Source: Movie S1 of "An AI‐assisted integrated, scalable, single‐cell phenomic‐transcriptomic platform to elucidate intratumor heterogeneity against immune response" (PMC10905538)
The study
The authors pair patient-derived head and neck squamous cell carcinoma (HNSCC) cells with NK-92MI natural killer cells in microfluidic traps, image them live, and use neural networks to score cell type and status in each trap. Ten HNSCC lines are compared.

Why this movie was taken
It is an example of a single trap at an effector-to-target ratio of 1:1, one NK cell in forced close contact with one tumour cell. Tumour cells are labelled with CellTracker Orange (shown red) and NK cells with CellTracker Violet (shown blue). The medium contains CellEvent Caspase-3/7 Green, which reports apoptosis (green). Brightfield (grey) shows the trap walls. It is a single panel, a 56 x 72 pixel crop from a stitched confocal image of the whole chip, under slow perfusion. Images were taken every 20 min for 24 h (73 frames). No clock or scale bar; the HNSCC line is not stated.

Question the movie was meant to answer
What happens to each of the two cells while they are held together, and does either show caspase-3/7 signal, and when?

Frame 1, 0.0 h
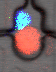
A single NK-92MI cell is pressed against a single HNSCC tumour cell, so its killing can be followed without help from neighbours. NK-92 cells are known to lack most inhibitory KIRs and to read targets through activating receptors such as NKG2D and NKp30. If activation wins, the NK cell builds an immune synapse, polarises its lytic granules and releases perforin and granzymes; granzyme B, or death ligands such as FasL, can then activate target caspases. Cleaved CellEvent binds DNA, so caspase-3/7 activity should appear as nuclear signal. The experiment asks whether this tumour cell succumbs or resists, and what happens to its attacker.

The pair already touches along a broad, slanted boundary, with the NK cell conforming to its larger partner. That allows a synapse but does not prove one, because the trap forces the contact. The tumour cell is rounded, as expected for a suspended carcinoma cell, retains its CellTracker and shows no clear caspase signal. Unexpectedly, the caspase channel is strong across most of the NK cell. It may be apoptotic already, perhaps stressed by loading, but violet-dye bleed-through or background could give the same overlap; its persistence or change will help to decide.

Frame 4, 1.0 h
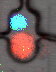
The NK cell gives up most of its broad contact without an evident hit on the tumour cell. Within 20 min it rounds up and shifts toward the trap neck, then lies obliquely across the upper trap, and by 1 h it is compact again, with only a narrow, dim zone between it and the tumour cell. Thin membrane contacts could persist unresolved there, but a stable, spread synapse looks less likely. The reshaping could be active cortical remodelling, which would argue against a fully dead cell, though slow flow could also push a soft cell around.

Caspase-channel signal still fills the NK cell almost to its edge. Without shrinkage or fragmentation, this cannot separate early apoptosis from violet-dye bleed-through. The tumour cell settles slightly deeper and keeps its CellTracker, so its membrane is probably intact. Its few caspase-channel specks change position between frames and resemble those outside the cells, so they are probably noise rather than nuclear caspase activation.

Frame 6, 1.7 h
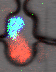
The NK cell re-engages its target. By 1.3 h it has put out a small extension toward the tumour cell, and by 1.7 h its body has elongated along the trap wall into a broader limb that overlaps the target's upper edge. Growth directed at the target suggests active, actin-driven probing by a living cell, though apoptotic blebbing or flow could also deform it. The contact could seed a synapse, but granule delivery cannot be seen here. The mixed signals at the tip probably reflect cells lying over one another; membrane transfer is possible but unproven.

The tumour cell also changes shape, narrowing at the top into a dimmer taper toward the NK cell, perhaps through its own protrusion or adhesive pulling. Its caspase-channel specks increase briefly, then vanish, so sustained caspase activation is not evident.

In the NK cell, that signal extends into the new limb. This is hard to reconcile with purely nuclear CellEvent, so it favours bleed-through and weakens the early-apoptosis reading.

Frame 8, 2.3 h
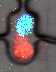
The NK cell retracts its limb but keeps hold of the target, then swings across the trap. By 2.0 h the limb has merged into a compact body with a blunt face on the tumour cell's upper end. By 2.3 h the body lies against the opposite wall, while its lower edge still overlaps the target. Pivoting about a retained contact suggests a motile NK cell scanning with some adhesion, perhaps through LFA-1 and ICAM-1, rather than a settled synapse, although flow could swing a tethered cell too.

The tumour cell keeps its taper toward the NK cell and sits slightly higher off the trap floor. The taper's persistence makes a brief distortion less likely and fits adhesive pulling or its own protrusion. Its CellTracker is retained, and its few caspase-channel specks again move between frames, so there is still no evident hit.

The NK cell's caspase-channel signal persists without shrinkage or fragmentation, so bleed-through still seems likelier than progressing apoptosis.

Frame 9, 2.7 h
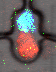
The NK cell keeps scanning rather than settling. Measured against the trap walls, it has swung back off the wall it reached at 2.3 h and moved toward the neck, where its rear now tapers, while a blunt tip still meets the tumour cell's upper end. A small lobe has appeared beside that tip, probably a new protrusion; a bleb is possible. Repeated repositioning around a retained contact fits weak or intermittent adhesion better than a spread, stable synapse, although flow may contribute.

The tumour cell stays in place, but its taper fills out into a broader shoulder beneath the NK cell. It may be relaxing as the pull on it eases, or extending its own cortex. It keeps its CellTracker and bulk, without shrinkage or fragmentation. The few caspase-channel specks within it are again in new positions, with similar ones outside, so there is still no convincing caspase activation.

The NK cell's caspase-channel signal remains cell-wide, adding no new evidence of apoptosis.

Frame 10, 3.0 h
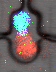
The NK cell renews its push onto the target, as it did at 1.7 h. Relative to the trap walls, it withdraws its rear from the neck and sends a narrowed front end over the tumour cell's shoulder, where the NK and tumour dyes now overlap. The side lobe is gone, so it was a short-lived protrusion or bleb, perhaps absorbed into this front. A broad rear with a tapered front fits actin-driven probing by a polarised cell, though flow could press it onto the target. The contact is deeper but still narrow, and the dye mixing may be cell overlap rather than membrane transfer.

The tumour cell holds its position, bulk and CellTracker. Its scattered caspase-channel specks have again changed places, so no lethal hit is evident.

In the NK cell, caspase-channel signal again extends into the front and looks patchier where the violet dye is weaker, as bleed-through would predict, but noise limits this comparison.

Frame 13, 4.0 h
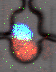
The NK cell turns its narrow probe into a broad contact, the widest so far. By 3.3 h it has drawn in the tapered front and lies across the trap, by 3.7 h it tilts back toward the neck on a blunt end, and in the last 20 min it drops onto the target and flattens against it, with NK and tumour dyes overlapping along most of that face. This fits adhesion spreading toward a synapse, which would weaken the earlier picture of only intermittent contact. However, a pulse of flow could also press the NK cell down. Persistence will be the test.

The tumour cell shortens against the trap floor, which it had almost reached, and broadens against one wall beneath the NK cell, as a soft, compressed cell would. Its CellTracker has dimmed gradually, by roughly 15% on the display since the start. The loss began before any caspase signal and has no step, so bleaching or slow dye loss is likelier than a failing membrane, and there is no blebbing or fragmentation. Its caspase-channel specks are slightly more numerous, but so are those outside, so no activation is evident. The NK cell's caspase-channel signal is still cell-wide.

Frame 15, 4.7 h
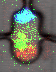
The tumour cell is now dying, and the likeliest cause is an NK hit. The broad contact lasted through 4.3 h, supporting a productive synapse over passive compression, while the target was still compact and free of caspase signal above background. By 4.7 h it shows a strong, compact caspase-3/7 patch, probably its nucleus, unlike the earlier shifting specks. Granzyme B delivered through perforin, or FasL, could activate caspases this way; in other NK-target pairs caspase-3 activity follows granzyme B by about 6 min (PMC6092488), which fits a hit within this 20-min gap. An earlier hit or spontaneous death remains possible.

Dilute CellTracker and scattered caspase signal also fill the trap up to the NK cell, while the lower body has dimmed abruptly. The tumour cell may have ballooned, or its membrane may already have failed and spilled its contents; no cell outline separates the two. Either reading points toward lytic death, perhaps through perforin damage or gasdermin E, which NK granzyme B can cleave (PMC10830654) and which causes ballooning (PMC5216131).

The NK cell has been carried off the target and flattened against the neck within the same 20 min. A swelling target could have pushed it, but it may have let go or been moved by a flow pulse. It keeps its violet dye and unchanged cell-wide caspase-channel signal.

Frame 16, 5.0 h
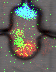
The tumour cell's diffuse caspase signal collapses within 20 min, but its dilute CellTracker only halves, so its contents have been lost incompletely. The scattered caspase signal that reached the NK cell at 4.7 h is almost gone from the upper trap, while a faint CellTracker haze there stays well above the level of the empty trap before 4.7 h. A failed membrane with slowly clearing contents would explain this, especially if the NK cell at the neck hinders perfusion; a thin, partly deflated bleb could look similar. Lytic death is the likelier reading, but the loss was not a complete washout.

What remains is a corpse on the trap floor: a CellTracker-rich lower body, probably retained, fixed-in-place protein, a dim CellTracker lobe along one wall, and the caspase-3/7 patch on that side. The patch is smaller and grainier, perhaps through loss of unbound reporter, but its persistence supports DNA-bound signal in a nucleus.

The NK cell stays wedged at the neck, its tip pushing slightly further in, and now has no visible contact with the corpse. Caspase activity in targets is thought to promote killer-cell detachment, but swelling or flow would also explain this gap. The NK cell keeps its violet dye, and its caspase-channel signal remains cell-wide.

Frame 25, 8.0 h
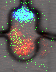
The tumour cell's caspase signal decays to a low, dispersed level and stays there. The compact caspase-3/7 patch breaks up by 5.3 h; caspase specks cover about 18% of the body then, about 10% from 6.0 h, and hover near that level to 8.0 h, still well above the background outside the trap. The slightly denser specks at 7.0 and 7.3 h thin out again at 7.7 h, so they are flicker and not a second activation. Leakage of reporter, DNA breakdown or bleaching could explain the fade; it does not rule out that the patch was nuclear.

Both cells shift together at 7.0 h: the tumour body lifts off the trap floor in one step and its dim lobe along the wall reaches further up, while the NK cell moves further into the neck. A flow or pressure change fits this simultaneous move better than renewed blebbing. The lobe then brightens slightly by 8.0 h, so some swelling of membrane-bound cytoplasm remains possible. The dilute CellTracker haze between the cells persists throughout, so the lost contents are clearing slowly or are still partly enclosed.

The NK cell stays at the neck and changes shape only modestly, moving far less per frame than before the target collapsed, without re-engaging. It keeps its violet dye and cell-wide caspase-channel signal without fragmenting, so its own death remains unproven.

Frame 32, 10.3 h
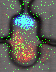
The tumour cell's remains settle into a stable state, with no sign of recovery or another abrupt lysis. The CellTracker-positive limb along the wall keeps its position and reach relative to the trap for over two hours, and the body stays off the floor. Loose debris would probably have been carried off by perfusion, so this material is more likely a cohesive, partly membrane-bound or cross-linked corpse. The dilute CellTracker haze between the cells meanwhile thins toward background, as expected if the contents lost earlier are now clearing or being diluted.

Caspase-channel specks become somewhat denser over the body, about 15% of it against about 11% before, but specks outside the cells double over the same period. The body's excess over that background is unchanged, so this is a rising baseline and gives no evidence of new caspase activity.

The NK cell still flexes between rounder and flatter shapes beneath the neck, with no broad re-engagement. It keeps its violet dye and bulk. Its caspase-channel signal is patchier in the last frame, within the usual flicker, so its viability remains unresolved.

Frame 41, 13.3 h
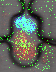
The NK cell and its dying target come back together gradually, with no sign of a second attack. From 10.7 h the NK cell lies obliquely below the neck, and by 12.0 h its underside meets the tumour cell's CellTracker-positive limb. That limb also shifts from the wall toward the trap's midline, so residual adhesion, slow swelling of the remains or flow could have closed the gap. The contact stays narrow, and the NK cell holds nearly the same pose, unlike its early swinging. It may be resting, exhausted or unwell, but its bulk and violet dye are retained and its caspase-channel signal remains cell-wide.

In the tumour cell, caspase-channel specks concentrate in the upper and middle body: they cover about a fifth of it at 10.7 h and close to a third by 12.0-12.3 h, while the lower part stays near 14%. The body's total excess over the background specks does not rise, so redistribution of existing reporter, perhaps on dispersed nuclear DNA moving with the limb, fits better than fresh caspase activity. The body remains cohesive and off the floor, without recovery or abrupt lysis.

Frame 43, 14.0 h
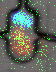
The pair stays in a quiet standoff, with no sign of a renewed attack or of further collapse of the tumour cell. Relative to the trap walls, the NK cell keeps its oblique pose below the neck and draws in only slightly, while its underside still meets the tumour cell's CellTracker-positive upper end. Contact without spreading or swinging suggests passive proximity or residual adhesion more than active scanning. The NK cell keeps its bulk, violet dye and cell-wide caspase-channel signal, so it could be a resting live cell or an unwell one; nothing here decides between them.

The tumour cell's remains keep their outline and their gap from the trap floor, as expected of a cohesive corpse. Caspase-channel specks remain concentrated in its upper and middle body, although each frame's pattern differs in detail. That persistence modestly supports retained reporter on dispersed DNA, with noise superimposed, but does not show fresh caspase activity.

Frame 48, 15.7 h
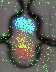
The pair remains in its standoff, with neither a renewed attack nor further breakdown of the target. The apparent descent of both cells at 15.7 h is matched by the trap walls, so it is a field shift, not migration or settling. Relative to the walls, the NK cell holds its oblique pose with its underside against the tumour cell's tapered upper end, and its outline changes only within the usual flicker. Early on it swung or reshaped within 20 min, so this prolonged stillness means its motility is much reduced. That fits a resting or exhausted cell, but also a dying one: its bulk, violet dye and cell-wide caspase-channel signal still do not decide.

The tumour cell's remains keep their CellTracker, outline and gap from the floor, probably as a cross-linked or partly membrane-bound corpse. Caspase-channel specks stay densest in its upper and middle body without a lasting rise, which favours retained reporter over a new wave of caspase activation.

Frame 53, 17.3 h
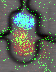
The standoff continues, with no renewed attack and no further breakdown of the target. Relative to the trap walls, which shift with the cells, the NK cell keeps its position, oblique pose and size, and its underside still meets the tumour cell's upper end without spreading over it. Almost two more hours of stillness strengthen the case for lost motility, whether from exhaustion or declining health. The NK cell neither shrinks nor fragments. Its caspase-channel signal is strongest inside a thin rim of violet dye alone, but dimmer bleed-through at a thin cell edge and reporter in a large nucleus would both give that pattern, so its viability stays open.

The tumour cell's remains keep their CellTracker, outline and gap from the floor. Caspase-channel specks still favour the upper and middle body and look slightly denser at 17.0 and 17.3 h, but background specks fluctuate too. Retained reporter on dispersed DNA remains likelier than renewed caspase activation.

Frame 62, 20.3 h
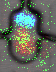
The pair stays locked in its standoff for another three hours, with no renewed attack and no further collapse of the target. Relative to the trap walls, the NK cell keeps its oblique pose, and its lower edge stays against the tumour cell's upper end without spreading over it; its small outline changes come and go between frames.

The NK cell still has its bulk and violet dye 20 h after its caspase-channel signal was first seen. Apoptotic lymphocytes in culture usually shrink, fragment or lyse within hours, so this persistence argues further that the starting signal was mostly bleed-through. It does not prove the cell is alive now: the tumour corpse also keeps its dye, and the NK cell's long stillness still fits exhaustion, quiescence or death.

The tumour cell's remains keep their shape and CellTracker. Caspase-channel specks still favour the upper and middle body, with no lasting rise, so retained reporter remains likelier than new caspase activity.

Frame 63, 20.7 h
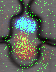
The standoff holds, with no renewed attack and no further collapse of the target. Both cells appear to drop, but the trap walls drop by the same amount, so this is a field shift and neither cell has migrated. Relative to the walls, the NK cell keeps its oblique pose, with its lower edge against the tumour cell's narrow upper end. Its caspase-channel signal varies within the usual flicker. It keeps its bulk and violet dye, so it shows no new sign of dying, but no motility that would prove it alive either.

The tumour cell's remains keep their CellTracker, shape and gap from the floor, as expected of a cohesive corpse. Caspase-channel specks still favour the upper and middle body, about 30% of it against 18% of the lower part. The lower part looks a little fuller than in the preceding frames, but within frame-to-frame scatter, so the reporter has not clearly redistributed and no new caspase activity is shown.

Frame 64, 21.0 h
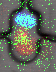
The standoff continues, with neither a renewed attack nor further collapse of the target. Both cells rise with the trap walls, reversing the field shift at 20.7 h, so neither has migrated. Relative to the walls, the NK cell keeps its oblique pose and its lower edge still meets the tumour cell's upper end without spreading over it. The NK cell keeps its bulk, violet dye and cell-wide caspase-channel signal; a dim violet haze toward the neck, faintly present before, could be a thin cell edge or scattered light and does not show renewed motility.

The tumour cell's caspase-channel specks remain crowded into its upper and middle body, about 36% of it against 13% below. A pattern that recurs in the same place fits reporter held on dispersed DNA in a cohesive corpse. The specks look somewhat denser, but those outside the trap do too in this frame, so there is no sign of new caspase activity.

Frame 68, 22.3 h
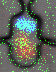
The standoff persists for another 80 min, with no renewed attack and no further collapse of the target. Both cells drop at 22.3 h, but the trap walls drop equally, so neither has migrated. Relative to the walls, the NK cell keeps its place, oblique pose and elongation below the neck, with no shape change that would show renewed motility. It retains its bulk, violet dye and cell-wide caspase-channel signal, and its lower edge still meets the tumour cell's upper end without spreading, so resting, exhausted and dead all remain possible.

The tumour cell's remains keep their CellTracker, taper and gap from the floor. Caspase-channel specks stay concentrated in the upper and middle body in every frame, about a third of it against a sixth of the lower part, including at 22.3 h. The denser look at 21.0 h does not build into a sustained rise, which favours retained reporter plus noise over new caspase activity.

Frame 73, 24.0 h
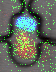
The movie ends in the same standoff, with no renewed attack and no further collapse of the target. Relative to the trap walls, the NK cell keeps its oblique pose below the neck, its lower edge against the tumour cell's upper end without spreading. It still has its bulk, violet dye and cell-wide caspase-channel signal. Bleed-through remains the likelier source of that signal, but whether the NK cell is resting, exhausted or dead is unresolved.

The tumour cell's remains keep their CellTracker, taper and gap from the floor. Caspase-channel specks stay densest in the upper and middle body. They are denser throughout 22.7-24.0 h, about 30% of the body against 24% before, but specks outside the trap increase from about 3% to 5%, enough to account for it, so retained reporter is still likelier than new activity.

Over 24 h, the tumour cell shows its clearest caspase-3/7 signal at 4.7 h, after broad NK contact, then partly collapses. That order supports an NK-induced death, although no viability dye confirms death and one pair cannot exclude a spontaneous one.

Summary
A single NK-92MI cell works on one HNSCC cell through repeated contacts that can mature into a lytic synapse. Perforin and granzymes, or death ligands, can then activate target caspases; none of these is imaged here. From 0 to 3.7 h the NK cell rounds, extends limbs, retracts and pivots against the target, which fits probing by a live cell with some help from flow. It flattens broadly on the tumour cell at 4.0–4.3 h. By 4.7 h the tumour cell shows a compact caspase-3/7 patch while its dilute dye fills the trap up to the NK cell, which now lies at the neck. By 5.0 h the diffuse caspase signal is gone and the dye haze has halved; the haze clears only by about 10–11 h. This fits swelling or spilling through a failing membrane. The patch breaks up by 5.3 h, and dispersed specks then remain above background to 24 h. The remains stay cohesive. Their CellTracker had faded slowly before death, then dropped abruptly at 4.7 h. The NK cell moves little after 5.0 h, touches the remains again by 12.0 h, and keeps its bulk and violet dye.

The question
The movie answers this partly. The tumour cell probably dies: its caspase-3/7 signal appears between 4.3 and 4.7 h, just after the broad contact. The order supports NK killing, but one pair cannot exclude spontaneous death, and no viability dye confirms it. Later specks do become denser, but specks outside the cells increase in step, so no second caspase activation is shown.

The NK cell shows caspase-channel signal from 0.0 h to 24.0 h, so no onset is visible. The NK cells in the authors' 2:1 and 3:1 movies carry it from the first frame too, and it tracks the violet dye's strength, so violet bleed-through is very likely. This also means the channel could hide real NK apoptosis, so the NK cell's final viability is unknown.

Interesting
First, the tumour cell's contents spread through the trap as its caspase signal appears, then clear in two phases. This could be gasdermin E-driven lysis, since caspase-3 cleaves gasdermin E and causes ballooning (PMC5216131), or perforin damage. I am fairly sure of the spread, less sure that it was swelling, and the mechanism is a guess. Faster imaging with a membrane-impermeant DNA dye, plus gasdermin E or perforin knockout, would test it.

Second, the caspase-3/7 patch fades within about two hours, but reporter persists and from about 11 to 12 h concentrates in the upper body while the lower part stays flat. Fading also occurs in the companion movies, over several hours. Leaking or redistributed nuclear reporter could explain this, as could bleaching or movement out of focus. Confidence is moderate. A nuclear marker, z-stacks and target-only traps would help.

Third, the NK cell's movement falls about fivefold as soon as the target has collapsed, and falls a little further from about 12 h, even when touching the remains. It may be exhausted, resting or dying, wedged at the neck, or simply lack a live target. I am fairly sure of the stillness, not its cause. A viability dye, NK-only traps and a fresh target added late would distinguish these; violet-only controls without CellEvent would measure bleed-through.

